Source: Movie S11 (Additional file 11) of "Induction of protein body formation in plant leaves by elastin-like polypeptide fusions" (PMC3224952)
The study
The authors express fluorescent proteins, with or without an elastin-like polypeptide (ELP) tag, in Nicotiana benthamiana leaves by infiltrating them with Agrobacterium. They target the proteins to different cell compartments and examine where they go and how much accumulates.

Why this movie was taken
It belongs to the photobleaching experiments on leaf cells expressing pPGEK, a GFP-ELP fusion with a secretory signal peptide and a KDEL endoplasmic reticulum retention signal. Green is GFP fluorescence from this fusion; the round green structures are what the paper calls protein bodies. A laser repeatedly bleached a small region (white circle) inside one particularly large body, alternating with confocal imaging. Single panel, 28 frames over 2 min 18 s (about 5 s apart), no printed clock. Scale bar 10 µm. The leaf cell type, days after infiltration and whether the p19 silencing suppressor was co-expressed are not stated for this movie.

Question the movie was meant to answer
How does GFP fluorescence inside and outside the circle change over time during repeated bleaching, and what does this say about the fusion protein's mobility?

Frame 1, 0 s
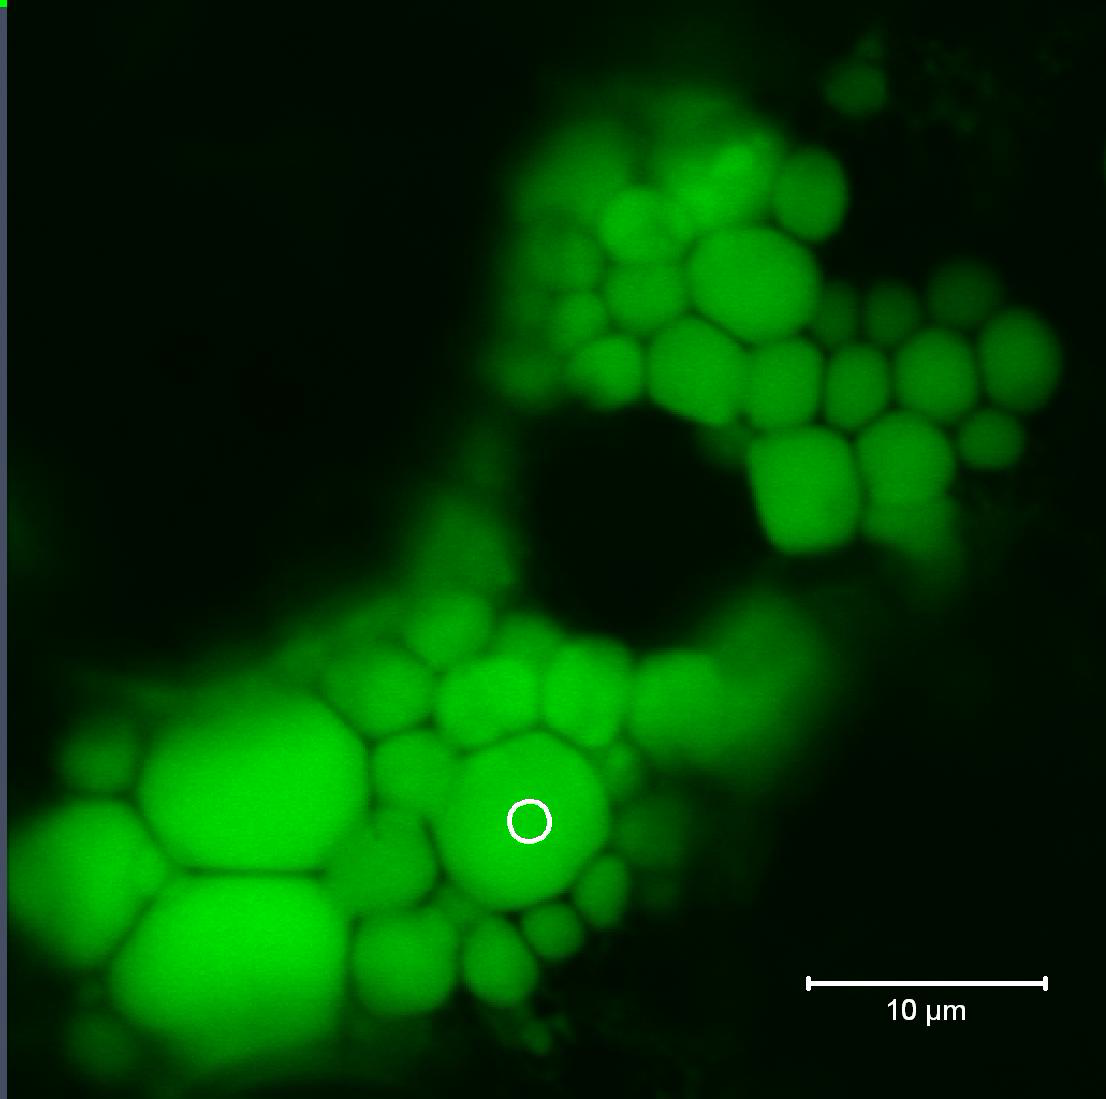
This leaf cell has packed large amounts of the GFP-ELP fusion into protein bodies. The signal peptide sends the new protein into the ER lumen, and KDEL returns escapees from the Golgi. In other work, ELP fusions at high concentration condense inside the ER, and an ER-membrane marker outlines each body, even where several lie side by side (PMC4876836); the membrane itself is unlabelled here. The bodies range from about 2 to nearly 10 µm across and press together into flattened faces, yet thin dark seams still separate them, so they have stayed distinct compartments, probably with membrane and a little cytosol between them. Faint lacy signal at the cluster edges is probably ordinary ER, far dimmer than the bodies. The round GFP-free space between the clusters, about 9 to 10 µm across, is probably the nucleus: another movie of this study shows bodies gathered around a nucleus of that size and look. Nothing marks it here, so a small vacuole isn't excluded.

The targeted body, about 7 µm wide, is evenly fluorescent inside and outside the roughly 2 µm circle, so no bleaching is evident yet and the fusion fills the lumen without visible substructure. Repeated bleaching now tests mobility: if the fusion is fixed in a solid, a dark spot should persist in the circle; if it diffuses, the whole body should dim. Loss from neighbouring bodies would suggest exchange between them, provided imaging itself bleaches little.

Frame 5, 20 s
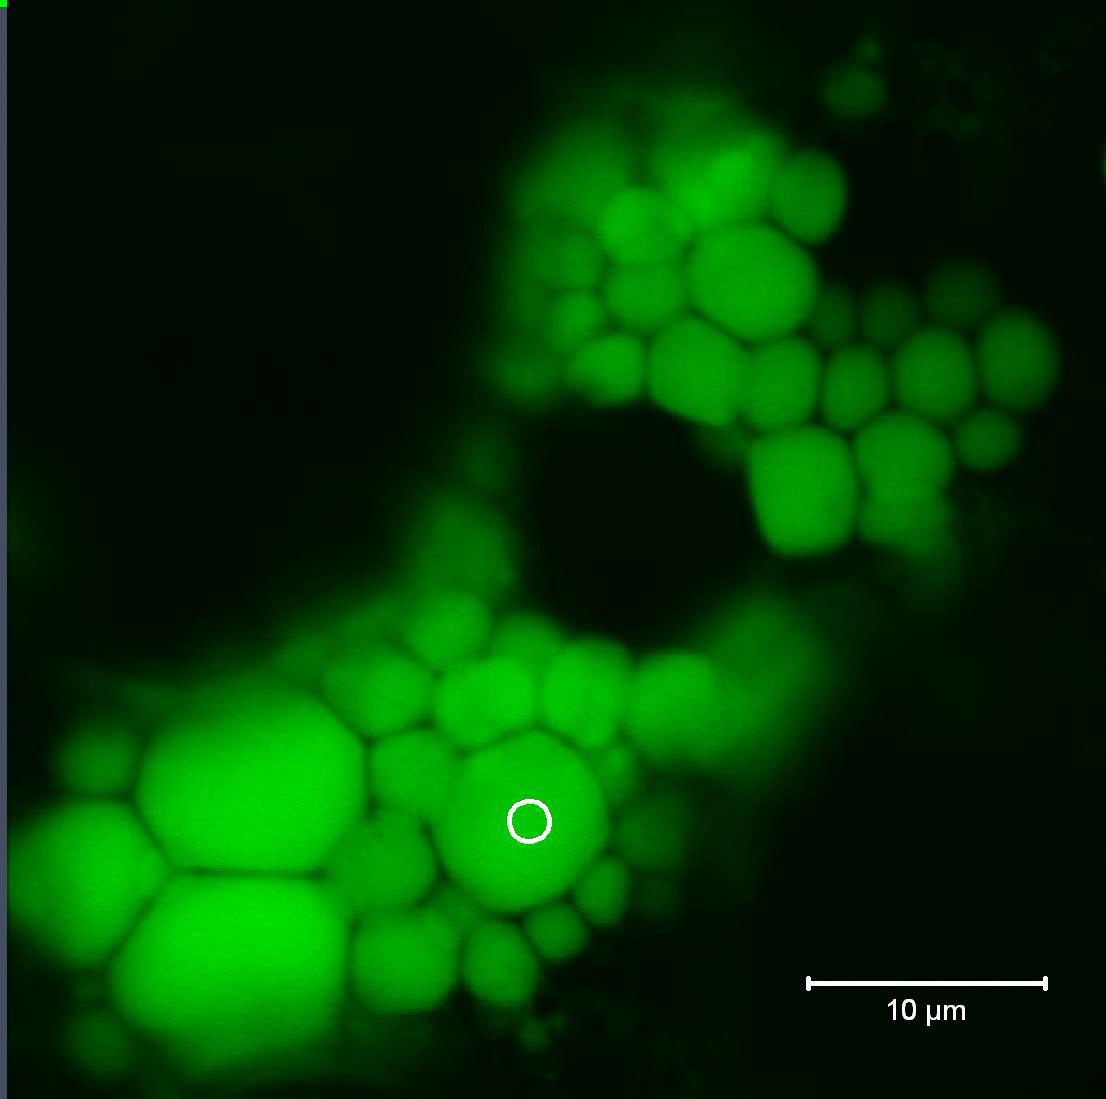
The GFP-ELP pool in the targeted protein body is still essentially intact, and the bleaching has left no mark on it yet. Its lumen stays evenly fluorescent right up to its boundary, with no dark spot at the circle. The body has lost only about 3% of its brightness since the start, mostly in the first images, and several neighbours have lost a similar 1 to 4%. A loss shared with unbleached bodies points to routine imaging or a slight focus change, so these first 20 s serve as a baseline. The evenness therefore says nothing about mobility yet, because there is no bleached protein to mix.

The bodies keep their sizes, contacts and dark seams, with no fusion or splitting. The small ones around the target shift only slightly, and the faint ER-like patches at the cluster edge rearrange a little, so the cytoplasm is probably still streaming gently around a tightly packed cluster.

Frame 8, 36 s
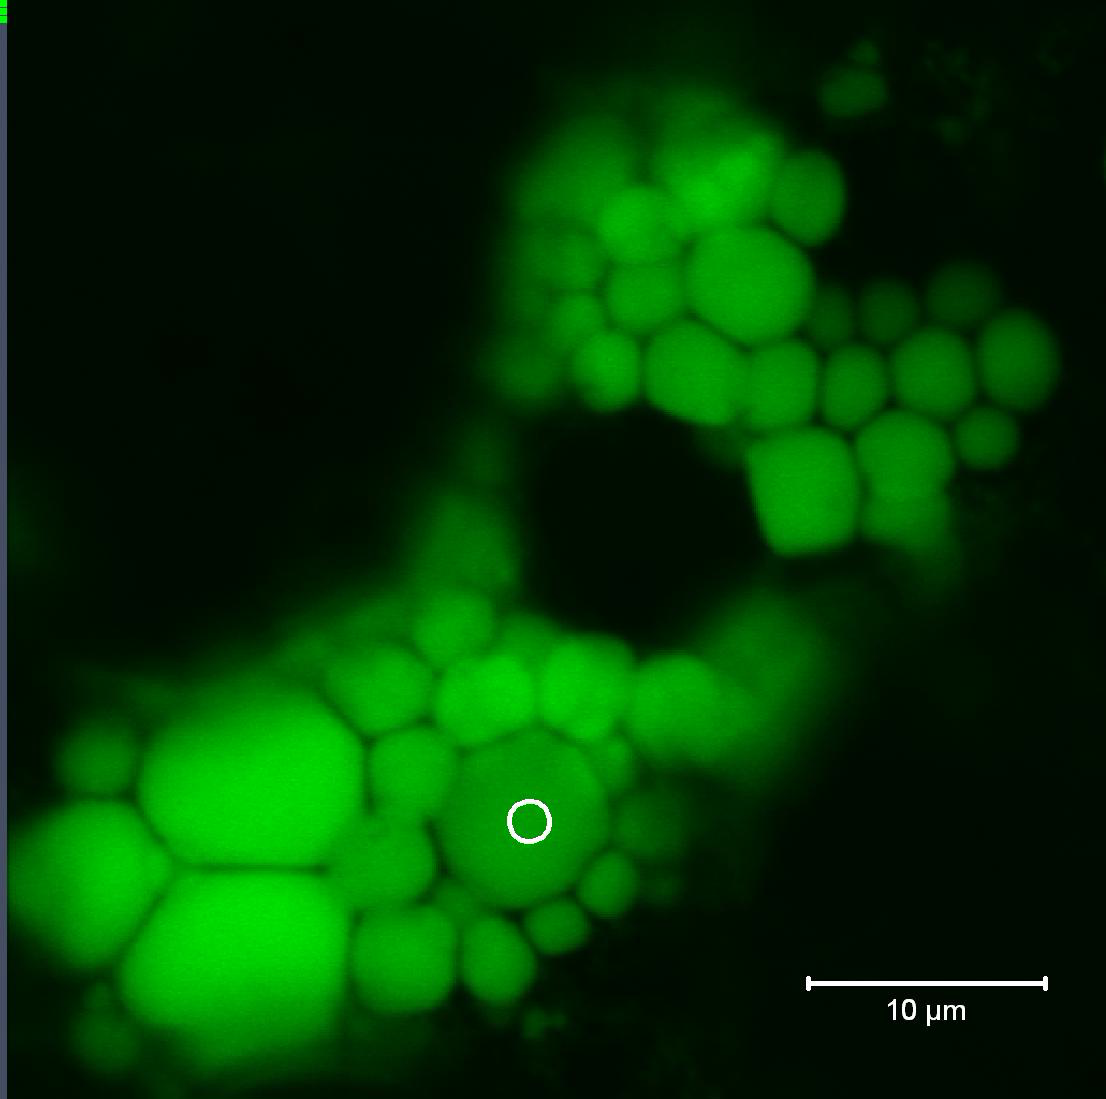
The GFP-ELP fusion is mobile throughout the targeted protein body: bleached molecules leave the circle and unbleached ones replace them between pulses. Bleaching first shows at 26 s, as a sudden loss of nearly a tenth of the body's signal after the steady first 20 s. By 36 s the body has lost about a quarter, by the same proportion inside the circle and out toward the rim, and no dark spot marks the circle. This argues against a rigid deposit. Evening out over a radius of about 3.5 µm within roughly 5 s suggests a diffusion coefficient of at least some tenths of a µm²/s, a rough estimate. In other work, irradiating part of one GFP-ELP body also converted the whole body rapidly (PMC4876836).

The steep loss stops at the body's boundary. The larger bodies pressed against it keep their brightness, so neither scattered bleaching light nor routine imaging explains the dimming, and any exchange with them must be far slower than mixing inside the body. A continuous membrane probably confines the fusion, though narrow ER connections allowing slow exchange remain possible. The small bodies beside the target still shift slightly.

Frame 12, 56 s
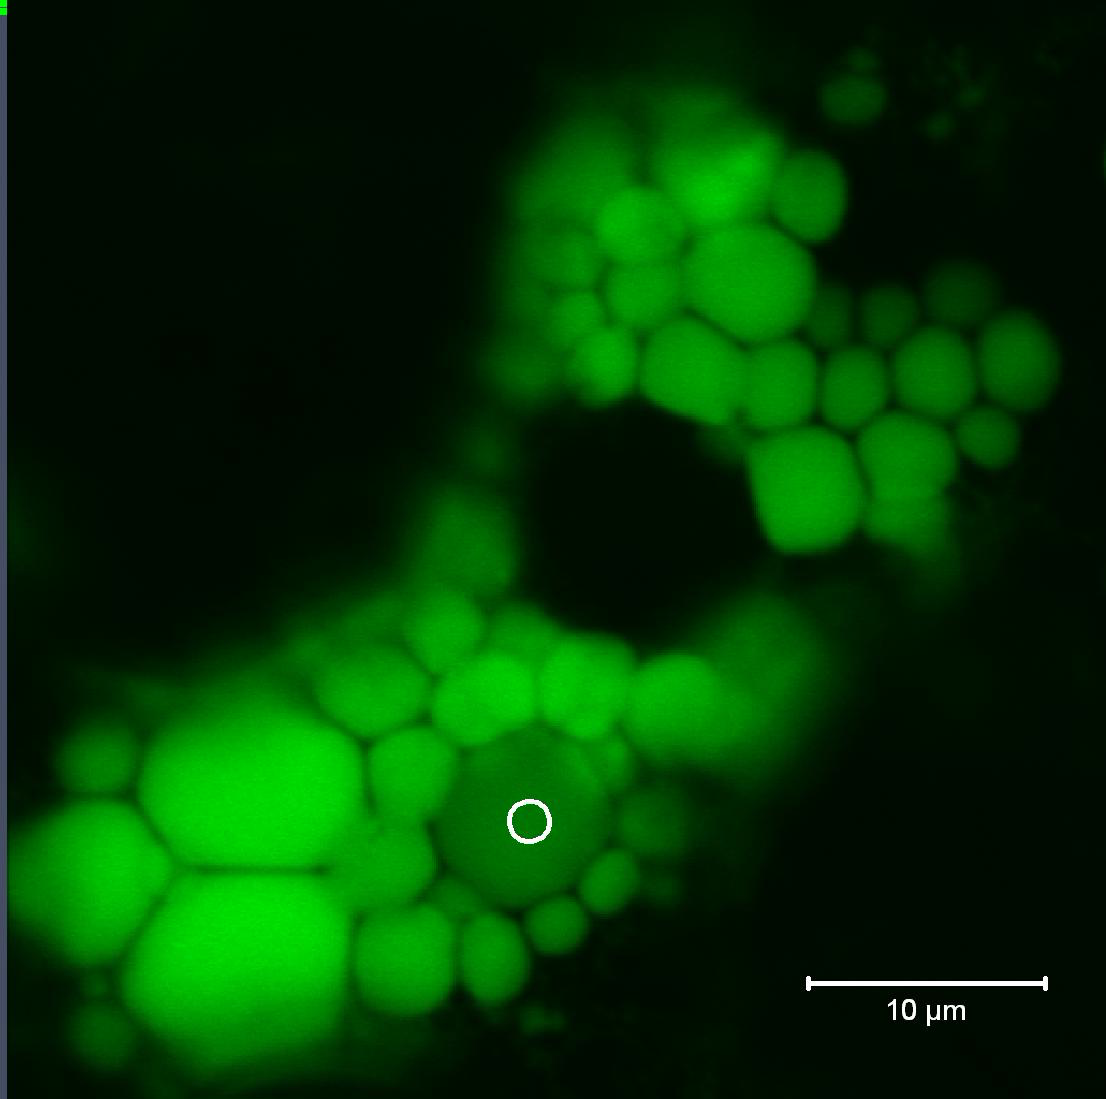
The GFP-ELP fusion keeps mixing through the whole lumen of the targeted body, so each pulse at the small circle draws down one shared pool. The body darkens at every image from 36 to 56 s, to a little over half its brightness before bleaching, and is now one of the dimmest of its size in the cluster, while the circle stays about as bright as the lumen around it. The fall has not levelled off, as it would if much of the fusion were fixed outside the circle and out of the laser's reach. A small immobile fraction can't be excluded.

A faintly brighter crescent has emerged along the body's rim, toward the bright neighbours beside the GFP-free space. It is probably light from unbleached bodies overlapping in depth, though a slower-mixing zone is possible.

The larger bodies touching the target hold their brightness, so any loss from them into it is too slow to see. Two of the small bodies at its outer edge are about 7% dimmer than at 20 s. That could be slow exchange, stray bleaching light or lost glow from the target, and is too little to interpret yet. Some neighbours slide and round up slightly without fusing, which fits separate, deformable, membrane-bound compartments.

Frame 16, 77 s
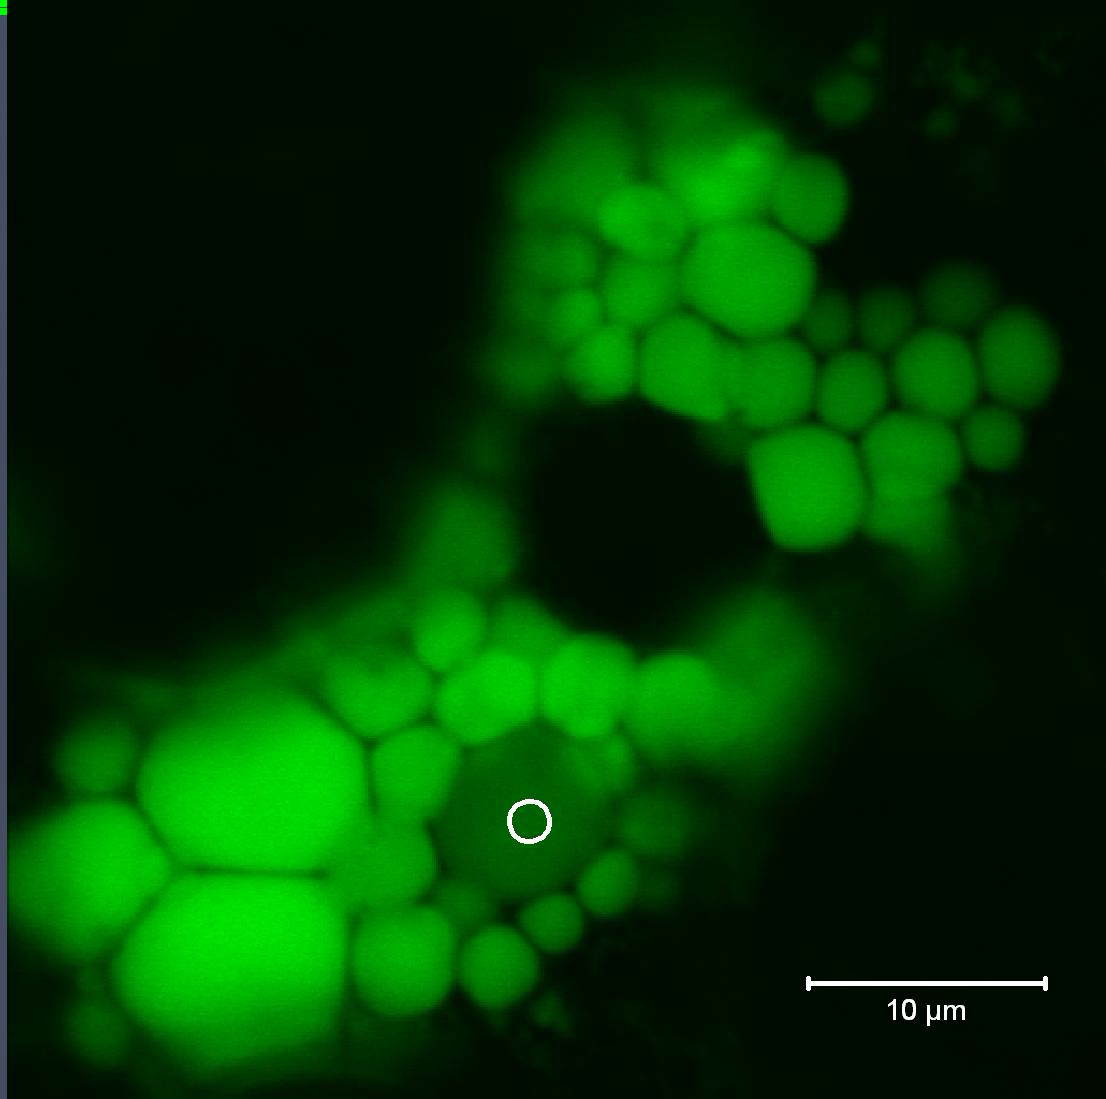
The targeted body's shared pool of fluorescent GFP-ELP keeps shrinking. Its lumen dims from 56 to 77 s to a little under half its brightness before bleaching, still with no darker spot at the circle, so mixing keeps pace with the bleaching. The steps are getting smaller, and also as a share of what remains: about 9% was lost per image at first and about 4 to 6% now. A single mobile pool losing the same fraction at each pulse would not slow this way. Out-of-focus light from bodies above or below, an immobile fraction, or slow resupply from outside could each contribute.

The brighter patch along the rim now looks continuous with a small neighbour outside the body. This favours overlap in depth over a slow-mixing zone, though it doesn't settle it.

The large neighbours stay bright, and the small bodies around the target are now brighter than it is, so none shares its pool freely. One of them changes from oval to nearly round as it shifts, without fusing. It probably relaxes as crowding or cytoplasmic movement eases, which suggests a deformable, fluid-filled compartment.

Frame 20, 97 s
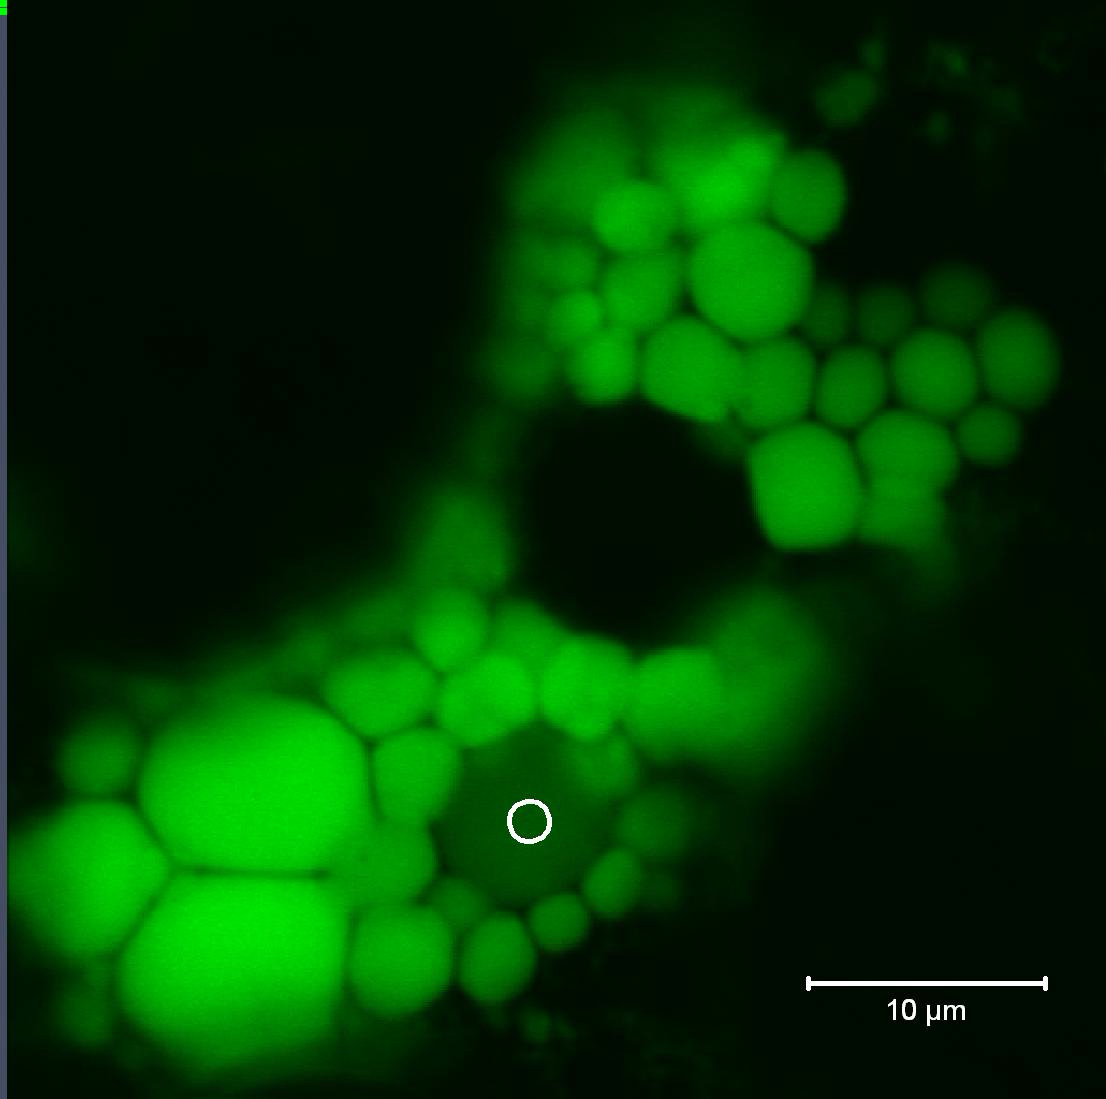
The targeted body's one mixed pool of fluorescent GFP-ELP is still being drained. Its lumen falls from under a half to little more than a third of its brightness before bleaching between 77 and 97 s, in small steps, with no darker spot at the circle. The decline has slowed but not stopped, so any immobile fraction can be no more than about a third. The remaining glow could also include light from bodies above or below.

The patch at the rim now stands out as a small rounded body of its own, with a visible edge against the darkened lumen. This strengthens the overlap explanation and makes a slow-mixing zone in the target unlikely. The larger touching neighbours remain bright, but three small bodies along the target's outer edge have by now lost about a tenth of their signal since 20 s. Distant bodies of similar size have not, so the loss is local: a little stray bleaching light, slow exchange, or less glow from the target itself.

A small body beside the target, nearly round at 77 s, is oval again by 97 s. My earlier idea that such bodies simply relax as crowding eases is therefore too simple: cytoplasmic movement probably squeezes them back and forth, or turns a non-spherical body in the optical section. None fuse.

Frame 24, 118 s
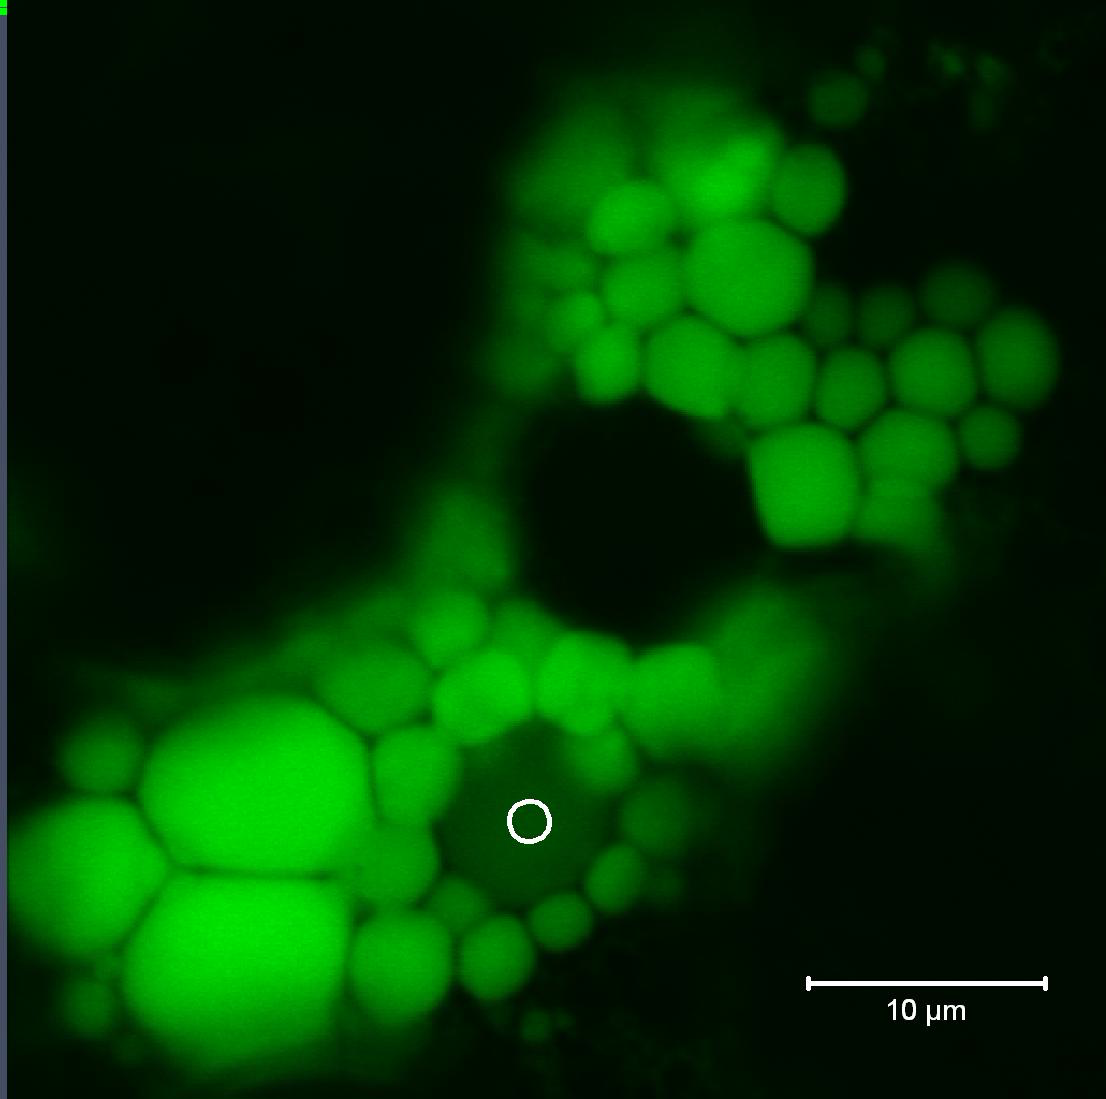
The fluorescent GFP-ELP pool in the targeted body is now small but still draining. From 97 to 118 s its lumen falls to about a third of its brightness before bleaching, and no darker spot forms at the circle. Each image now loses about 3 to 5% of what remains, well below the first steps, so part of the glow is being held up. Light from other depths, a small immobile fraction or slow resupply could do this, and the frames can't separate these.

The small body at the rim becomes brighter, rounder and more sharply bounded while the target keeps fading. Two regions of one mixed lumen could not diverge like this, so it is a separate compartment, probably moving further into the optical section.

One neighbour between the largest bodies and the GFP-free space dims by about 15% and blurs. It is probably drifting out of focus rather than losing GFP-ELP to the target, because larger bodies directly touching the target lose far less. Two of the small bodies at the target's outer edge keep fading, now about 16% below their level at 20 s, without blurring in the same way, so some of their GFP may really be lost. The small body that was oval at 97 s is rounder again, supporting repeated gentle squeezing or turning by the cytoplasm.

